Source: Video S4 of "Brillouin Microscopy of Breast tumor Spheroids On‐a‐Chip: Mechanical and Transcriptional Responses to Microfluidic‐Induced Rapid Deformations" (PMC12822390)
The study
The authors push spheroids of MCF10.DCIS.com cells (a human model of breast ductal carcinoma in situ) through narrow microfluidic channels and study their mechanics, shape, gene expression and invasion, using Brillouin, Raman and fluorescence microscopy.

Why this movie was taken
It shows the "recovery device", in which eight constrictions (40 µm wide, 190 µm high, 300 µm long) lead to a wider downstream zone holding an array of traps, each with a central 40 µm gap, designed to hold spheroids for later imaging. Spheroids (roughly 100 µm across) are introduced in culture medium at 3 ml/h. Single brightfield view from above, no fluorescent marker; spheroids look dark. The caption notes some debris in the capture zone. No drug treatment is mentioned. The printed clock runs from 0.01 to 22.95 s; many frames are repeats. Scale bar 500 µm.

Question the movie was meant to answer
What happens to spheroids when they reach the trap zone under flow: where do they go, do they stay, and what do they look like there?

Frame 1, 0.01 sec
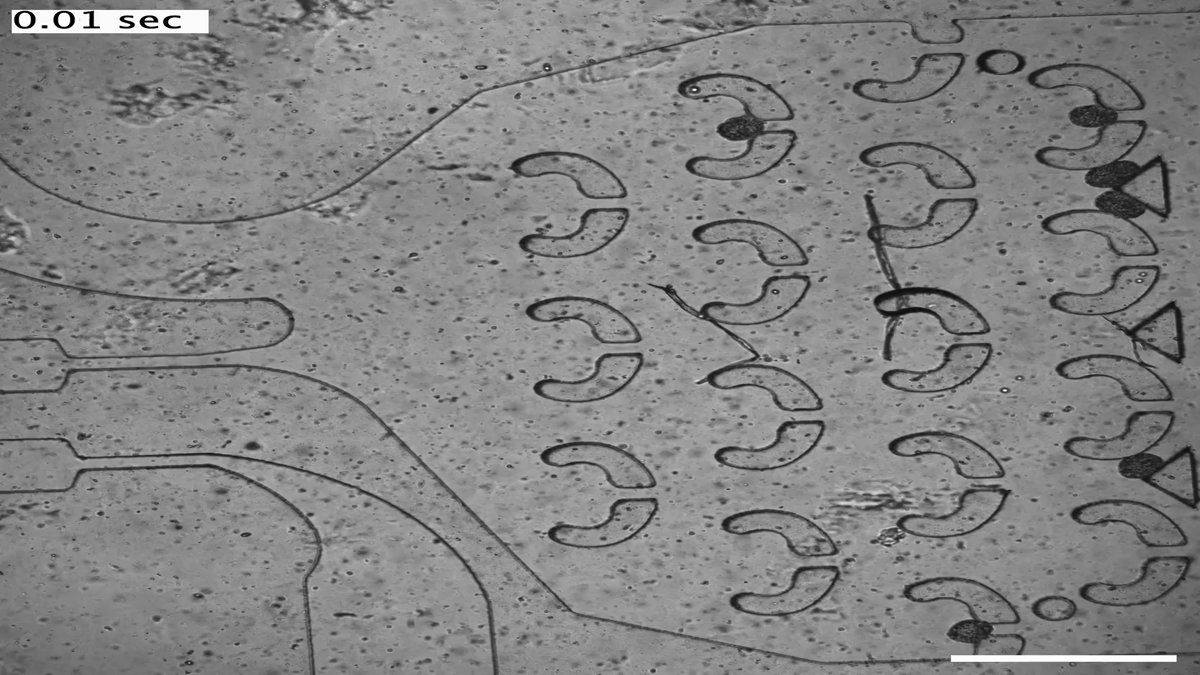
Each spheroid is a compact ball of MCF10.DCIS.com breast carcinoma cells. In epithelial spheroids generally, cadherin junctions bind the cells together, and their actomyosin cortices resist stretch, so the ball behaves as a viscoelastic tissue. A 40 µm constriction forces a roughly 100 µm spheroid to elongate, probably by deforming its cells and, if the strain lasts, shifting their neighbours. The channel then widens, so flow slows and the stress eases. Medium leaks through each trap's central gap, drawing a spheroid into the cup and pressing it there as long as its tissue resists being squeezed through. The movie tests whether spheroids lodge, stay and remain whole.

Capture has already begun. Six dark spheroids lie in the array: three sit at trap gaps, two lie together beside a triangular post between traps in the last column, and another rests against a lower post. Many upstream traps are still empty, so spheroids can evidently bypass them along the faster open paths. All six look dense and continuous, with no obvious shed cells, as expected of intact cell–cell adhesion. Their flattened outlines are not evidence of strain, because the frame itself seems compressed vertically. Fibres and specks around the traps are probably debris that could divert flow.

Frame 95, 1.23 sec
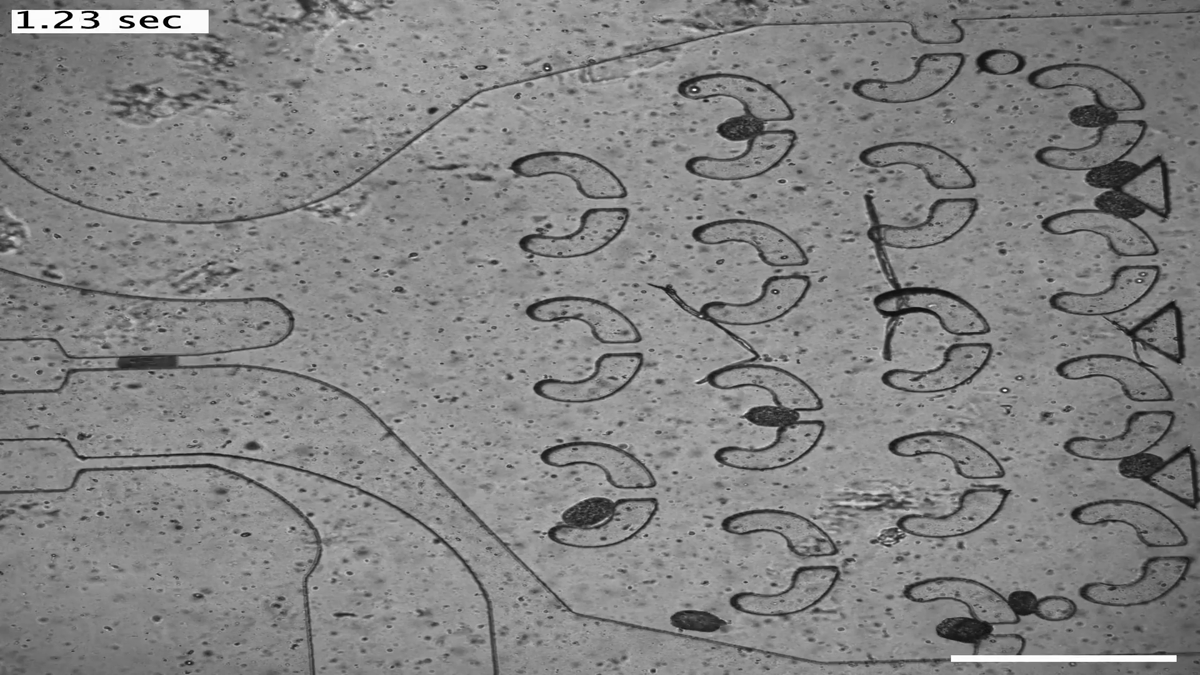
Spheroids now arrive in quick succession, and their tissue bends to the channel without visibly breaking. Inside a constriction each becomes a flat-ended plug about 130–140 µm long, so its cells must be squeezed sideways and stretched along the flow. Beyond the last constriction, free spheroids are compact again, though some stay angular: a plug at 0.91 s is a rounded body about 100 µm across by 0.94 s. This recovery, within about 0.03 s, suggests mainly elastic recoil of cortices and junctions. It is too quick for transcription, and probably for much neighbour exchange, while the angular shapes may be slower viscous relaxation.

Capture is selective. One spheroid enters a second-column cup by 0.64 s, reaches its gap by 0.84 s and stays; its narrowed front suggests pressure is drawing tissue into the opening while resistance stops it passing. Another rests off-gap on a first-column arm, and one lodges beside the round pillar near the bottom. One enters the already occupied lowest third-column trap: it touches the resident by 1.10 s and by 1.18 s lies over it as a single darker outline, so the two are probably stacked in depth and medium must still be leaking past the first. Others bypass the traps, and one pausing beside the lowest triangular post soon leaves, so contact alone does not ensure retention.

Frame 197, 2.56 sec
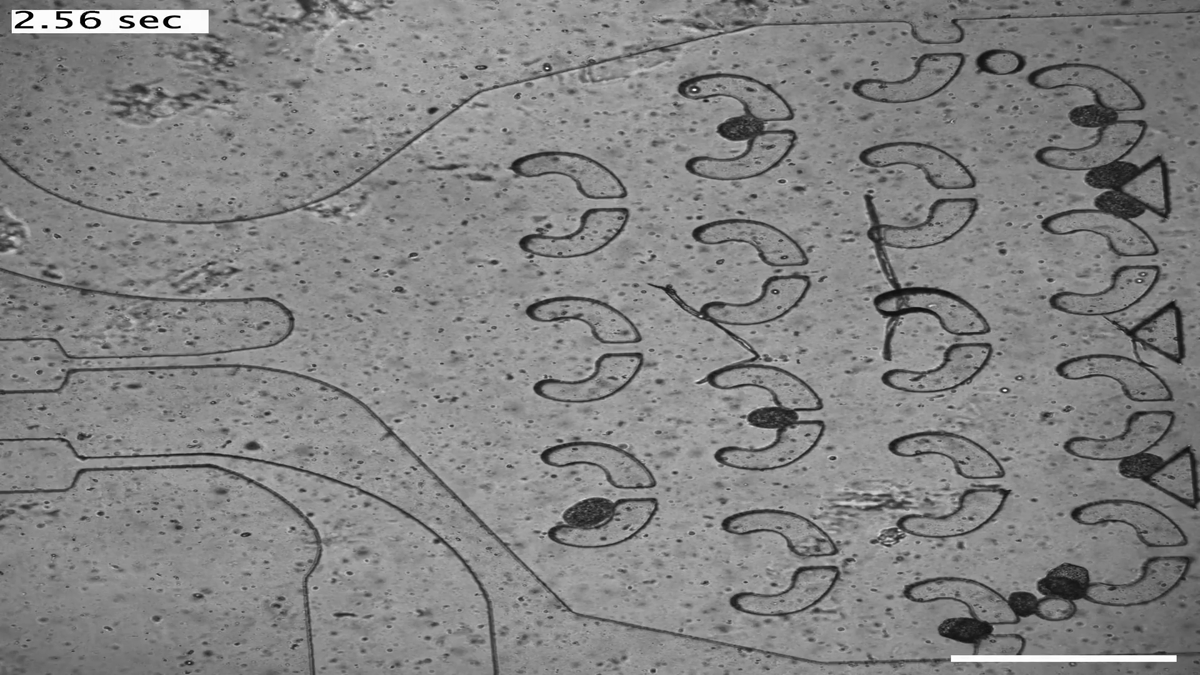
Two more spheroids join the one at the lower round pillar, and they jam against each other instead of entering an empty trap. The free spheroid near the lower wall reaches the pillar by 1.47 s. The plug leaves its constriction and has become a compact oval by then, which strengthens the case for rapid elastic recoil. It catches up by 1.68 s, and by 1.89 s both are wedged between the earlier captive, the pillar and the arm of a last-column trap.

The pair then barely moves. Their outlines are angular and partly overlap, with a darker shared area, so they are probably stacked in the 190 µm deep channel. Flow presses their soft tissue against its neighbours. This is contact, not fusion: in other spheroids, building junctions and merging takes hours.

The gap-held spheroids and the off-gap one on the first-column arm stay put and look intact, with no visible shed cells. No new spheroid is in the visible constrictions now.

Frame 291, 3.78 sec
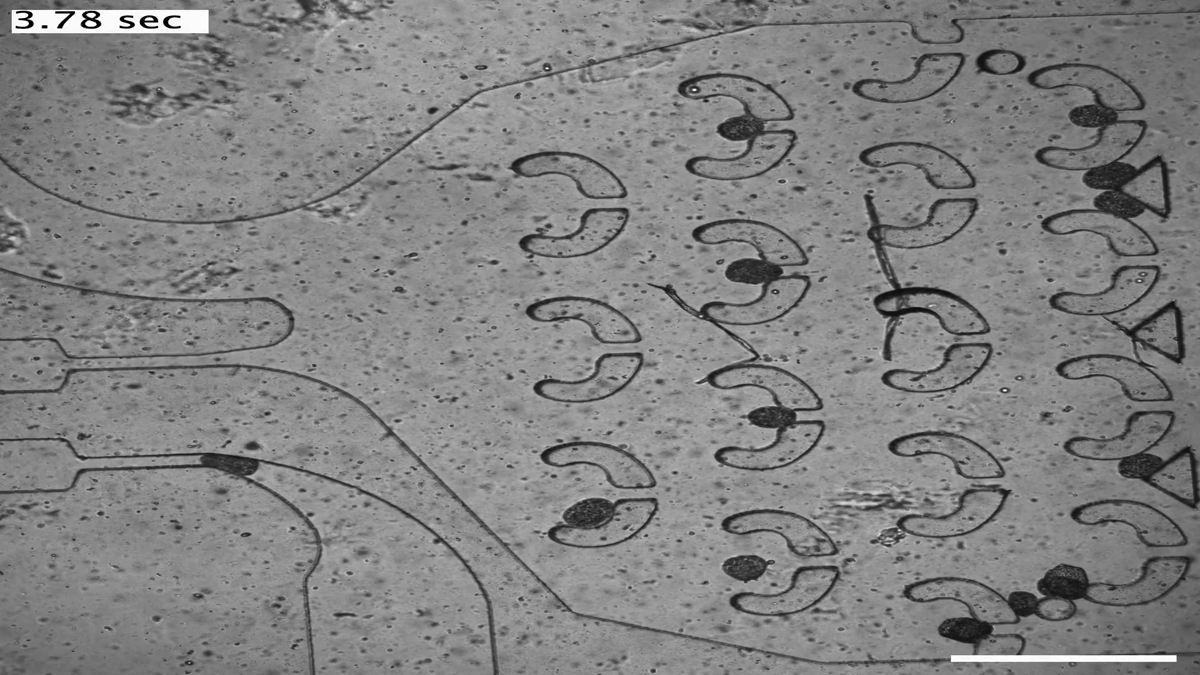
A new capture shows tissue being remoulded by suction at a trap gap. By 3.39 s a large, pale, round spheroid has reached an empty second-column trap. By 3.57 s its front meets the gap, and by 3.78 s it is narrower, darker and held there. Spheroid volume can hardly change in 0.4 s, so its smaller outline probably means that it rotated from a flattened face, or thickened in depth as flow wedged it in. Cortical and junctional resistance would then stop it passing.

A smaller oval spheroid skirts the occupied first-column trap and reaches the mouth of the lowest second-column trap, not yet lodged. Small bumps on both newcomers could be loosely attached cells or debris, but neither breaks up.

Further upstream, another spheroid is being forced into a constriction. It approaches along the curved channel as a compact body at 3.57 s, meets the mouth by 3.60 s, and by 3.78 s has advanced only about 50 µm, its front narrowed to the channel while its rear still bulges in the funnel. A free spheroid crosses that distance between two frames, so the tissue's own resistance to being narrowed now probably sets the pace. The earlier captives stay put.

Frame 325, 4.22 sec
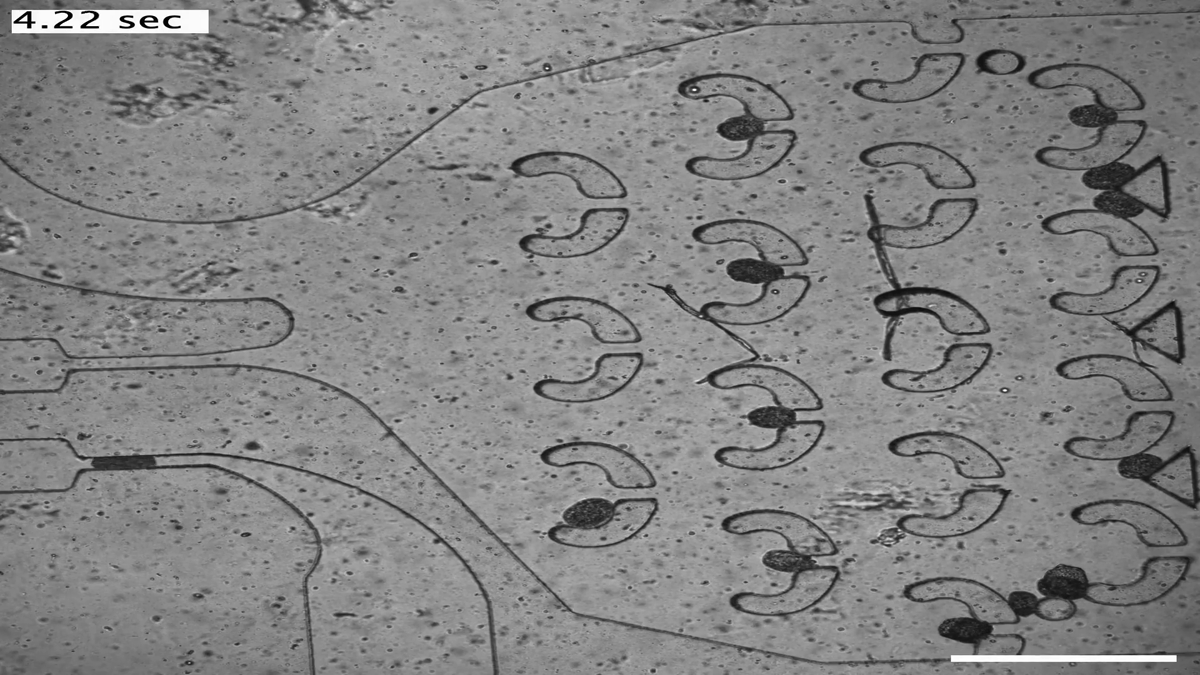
Suction through the gap completes the capture in the lowest second-column trap. The spheroid enters the cup by 3.86 s with its small bump leading, reaches the gap by 4.02 s and then hardly moves. It lengthens along the flow and its front narrows, so its cells probably yield slightly until cortical and junctional resistance balances the pressure. The bump is not seen to break away, which favours attached cells or debris over shedding.

At the upstream constriction, the spheroid that met the mouth at 3.60 s finally goes in. It creeps more and more slowly, about 75 µm in the first half second, as a viscoelastic tissue does under steady aspiration. In micropipette-style aspiration of other spheroids, a fast elastic step is likewise followed by slow viscous creep (PMC10045894). After about 4.1 s its bulging rear narrows into the channel and it accelerates, so that by 4.22 s it is a straight, flat-ended plug about 147 µm long moving at roughly 3 mm/s. Entry is therefore the slow step: once the last wide part has been squeezed in, mostly wall friction remains to hold it. The other captives stay put.

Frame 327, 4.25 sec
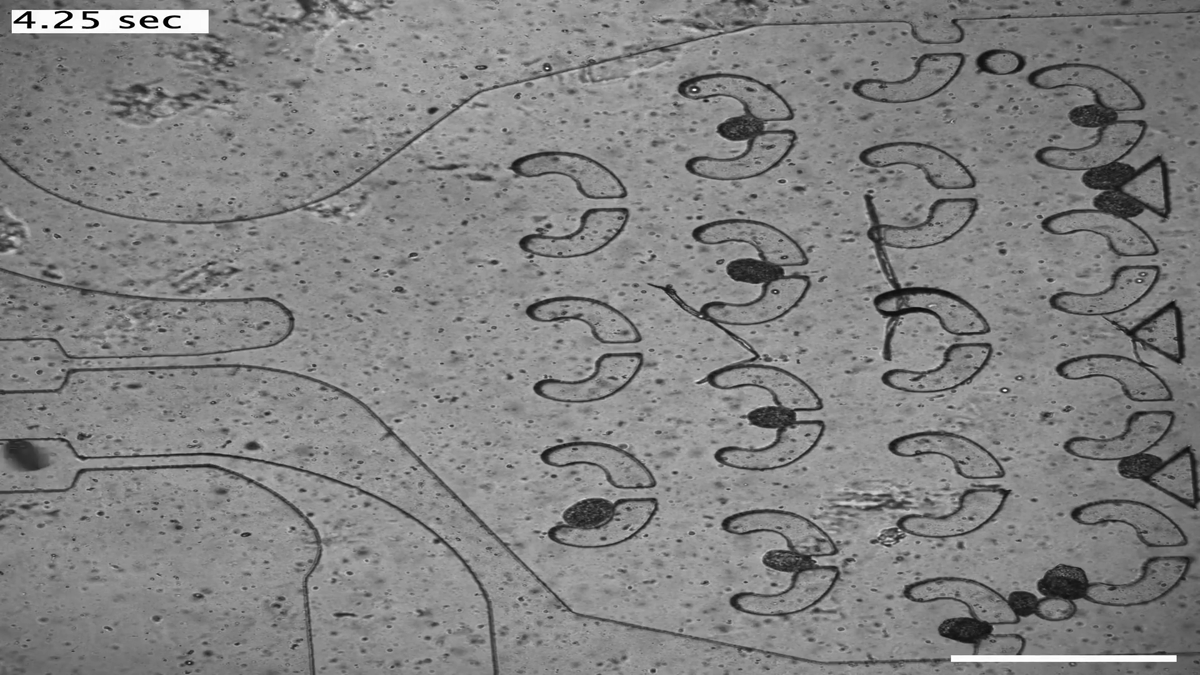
The confined spheroid shoots out of its constriction, and its tissue springs open almost at once. By 4.25 s the constriction is empty and a blurred, fast-moving spheroid lies in the wider chamber just downstream, more than twice as broad and about a quarter shorter than the plug at 4.22 s: roughly 110 µm each way, against 147 by 40 µm while confined. Such rapid widening fits elastic energy stored in stretched cortices and junctions, and puts most of the recoil within about 0.03 s, although motion blur hides the exact shape.

Having taken over half a second to enter, the spheroid leaves in one step, so its resistance to passage came mainly from being narrowed. The constrictions lie in series along one channel, as in the paper's movie of the deformation device (Video S1), so this spheroid probably has more squeezes ahead before it can reach the traps. The captives in the array do not shift.

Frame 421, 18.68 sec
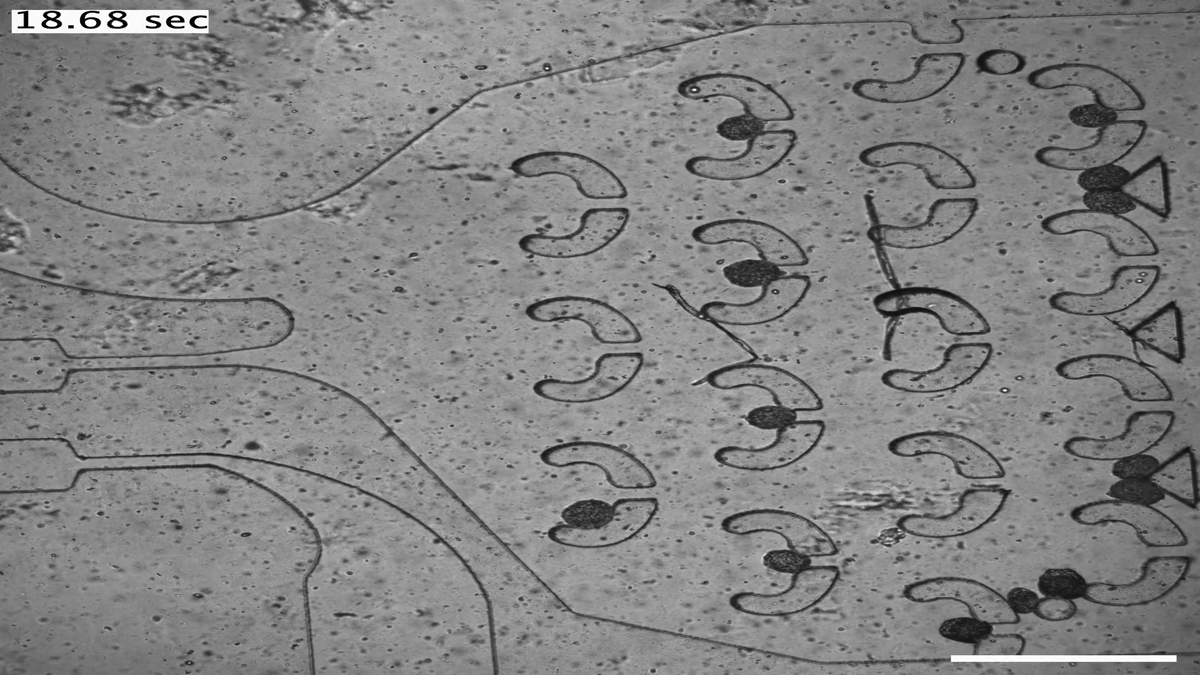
The captives hold: across a gap in the footage from 4.28 to 17.51 s, every spheroid in the array at 4.25 s still has a match, dense and whole. Cell–cell adhesion therefore withstands this load, at least at visible scale and assuming that flow continued. They are not rigidly fixed, since the pair at the uppermost triangular post has rolled into a row across the flow, with contact but no sign of fusion.

A new arrival stops against a captive. A compact oval spheroid passes the third column at 18.47 s and by 18.68 s lies between the resident at the lowest triangular post and the neighbouring trap arm. Their soft tissues flatten together or partly overlap in depth, although traps upstream remain empty. It has only just stopped, so this is contact rather than proven capture.

The upstream constriction shows how long entry can take. A spheroid already at its mouth at 17.51 s advances less than 20 µm by 18.00 s, then slips through and is a blurred, broader body in the chamber beyond by 18.06 s. A plug crosses the last constriction at 18.29–18.31 s, probably the same spheroid, and reaches the array as the new arrival. A second spheroid enters at 18.42 s and is through within about 0.2 s, so entry time varies widely, perhaps with size, stiffness or how well the tissue seals the mouth.

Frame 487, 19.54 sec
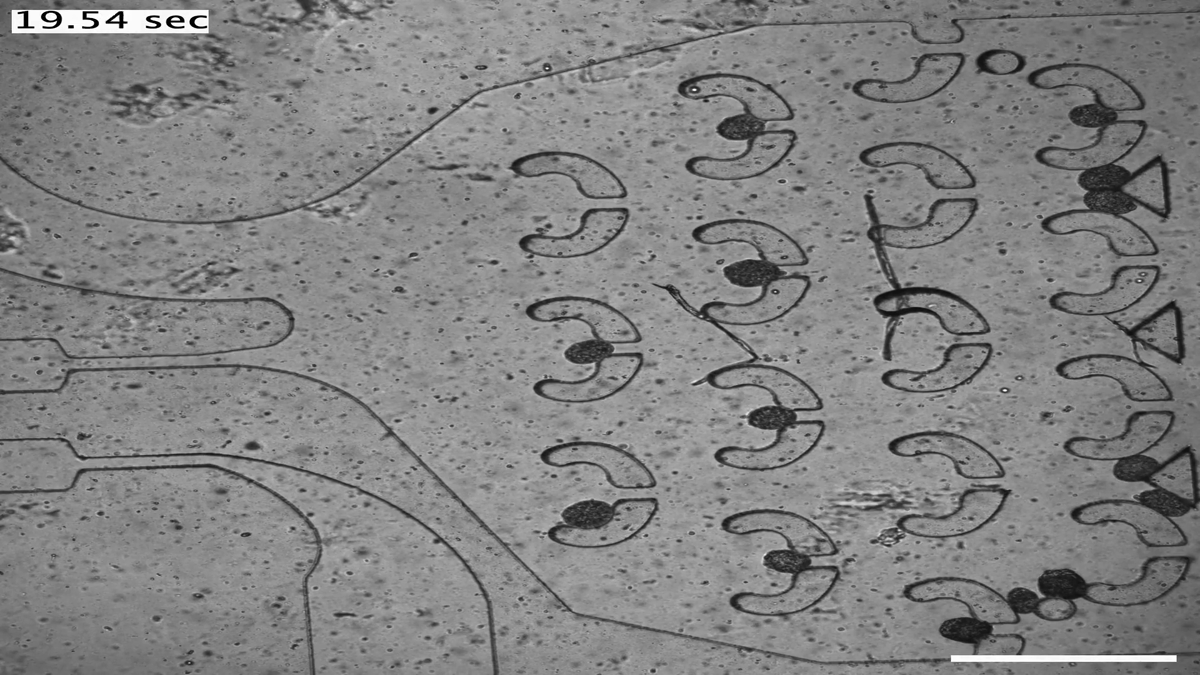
Flow through an empty gap has now seated a spheroid in the middle first-column trap, so this bypassed trap can catch when a spheroid's path carries it into the cup. The newcomer arrives between 18.68 and 18.84 s, then holds at the gap through 19.54 s. It stays a compact oval with no visible break-up or progressive squeezing through. Its tissue, probably through cortical tension and cell–cell adhesion, therefore balances the suction quickly, although slow creep over minutes is not tested here.

At the lowest triangular post, the recent arrival slips off the resident within about 0.03 s and is squeezed between post and trap arm by 18.84 s. It does not jam fully: it creeps on by about 15 µm by 19.54 s, ever more slowly, and a small clear-edged bump appears at its rear, perhaps a bleb or a loosened cell. Its oblique, angular outline and slowing slide suggest soft tissue conforming to a narrowing passage whose walls bear most of the load. The resident held it only briefly, and the easy sliding argues against firm new adhesion between the two.

The other captives stay put.

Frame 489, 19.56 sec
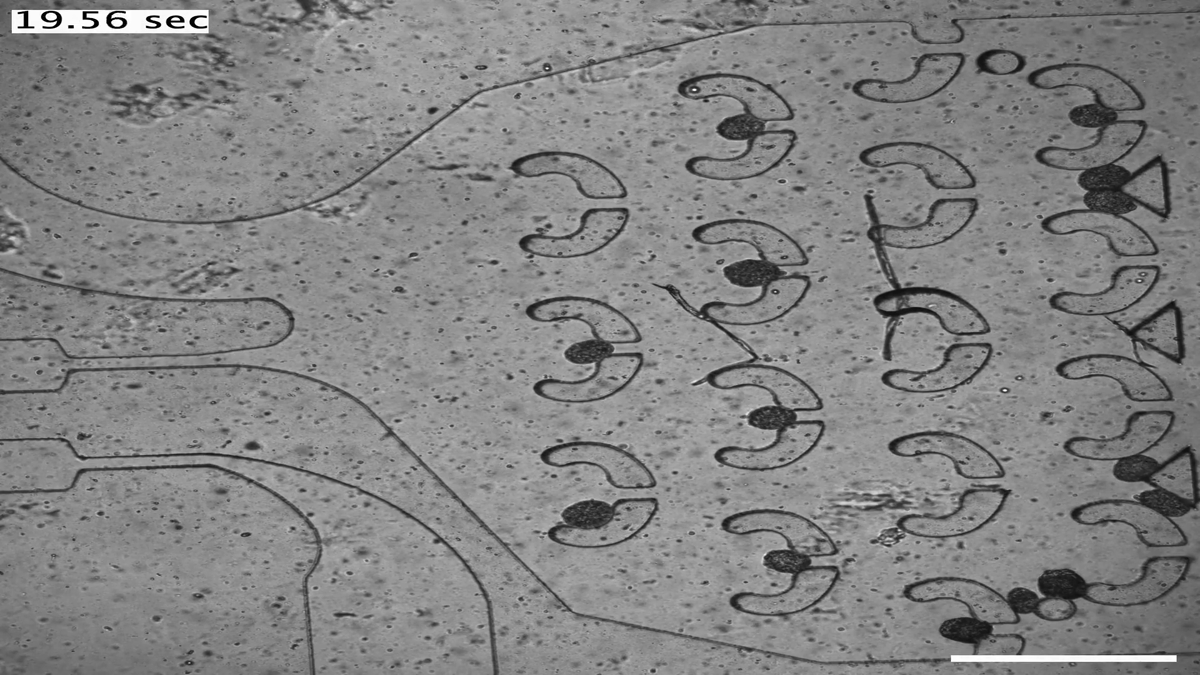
The array is at a mechanical standstill over this 0.02 s: every captive keeps its position and outline, and no spheroid arrives, leaves or sits in a visible constriction. The newest captive in the middle first-column trap neither advances into its gap nor rebounds, so its tissue remains balanced against the pressure of the medium. At the lowest triangular post, the oblique spheroid also stays wedged between post and trap arm, without visible further slip.

So short a pause adds little about strength. Cell–cell junctions and actomyosin cortices can creep or remodel over seconds to minutes, and such change would be invisible here. The stillness only shows that no fast slip or break-up is under way, and it cannot separate elastic support by the tissue from simple blocking by the walls.

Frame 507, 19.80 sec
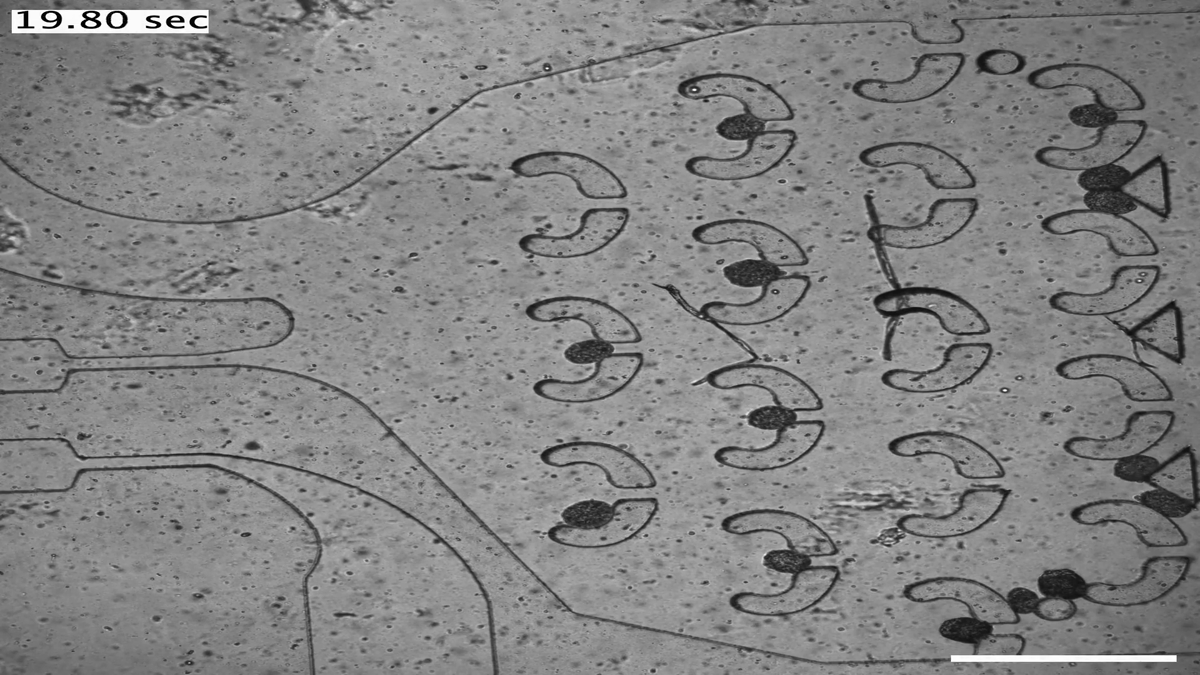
Most captured spheroids stay at rest, but one is creeping. The oblique spheroid at the lowest triangular post moves about 4 µm further between post and trap arm in this 0.24 s, roughly 16 µm/s, still whole and with its small rear bump attached. The medium therefore keeps pushing it through a passage narrower than itself, and its tissue probably yields or slips along the walls little by little. Its wall support slows it rather than stopping it.

The gap-held spheroids show no such drift. The newest captive, in the middle first-column trap, has now held its compact shape at the gap for about 1 s without being progressively drawn through, which suggests that the fast, mainly elastic part of its seating is over. No spheroid arrives or leaves. The touching pair at the uppermost triangular post keeps a distinct boundary between its members, so this remains contact rather than fusion.

Still slower creep, cortical remodelling and junction turnover would escape notice on this timescale. Brightfield outlines also cannot show whether individual cells are injured, so intact shape is not proof of viability.

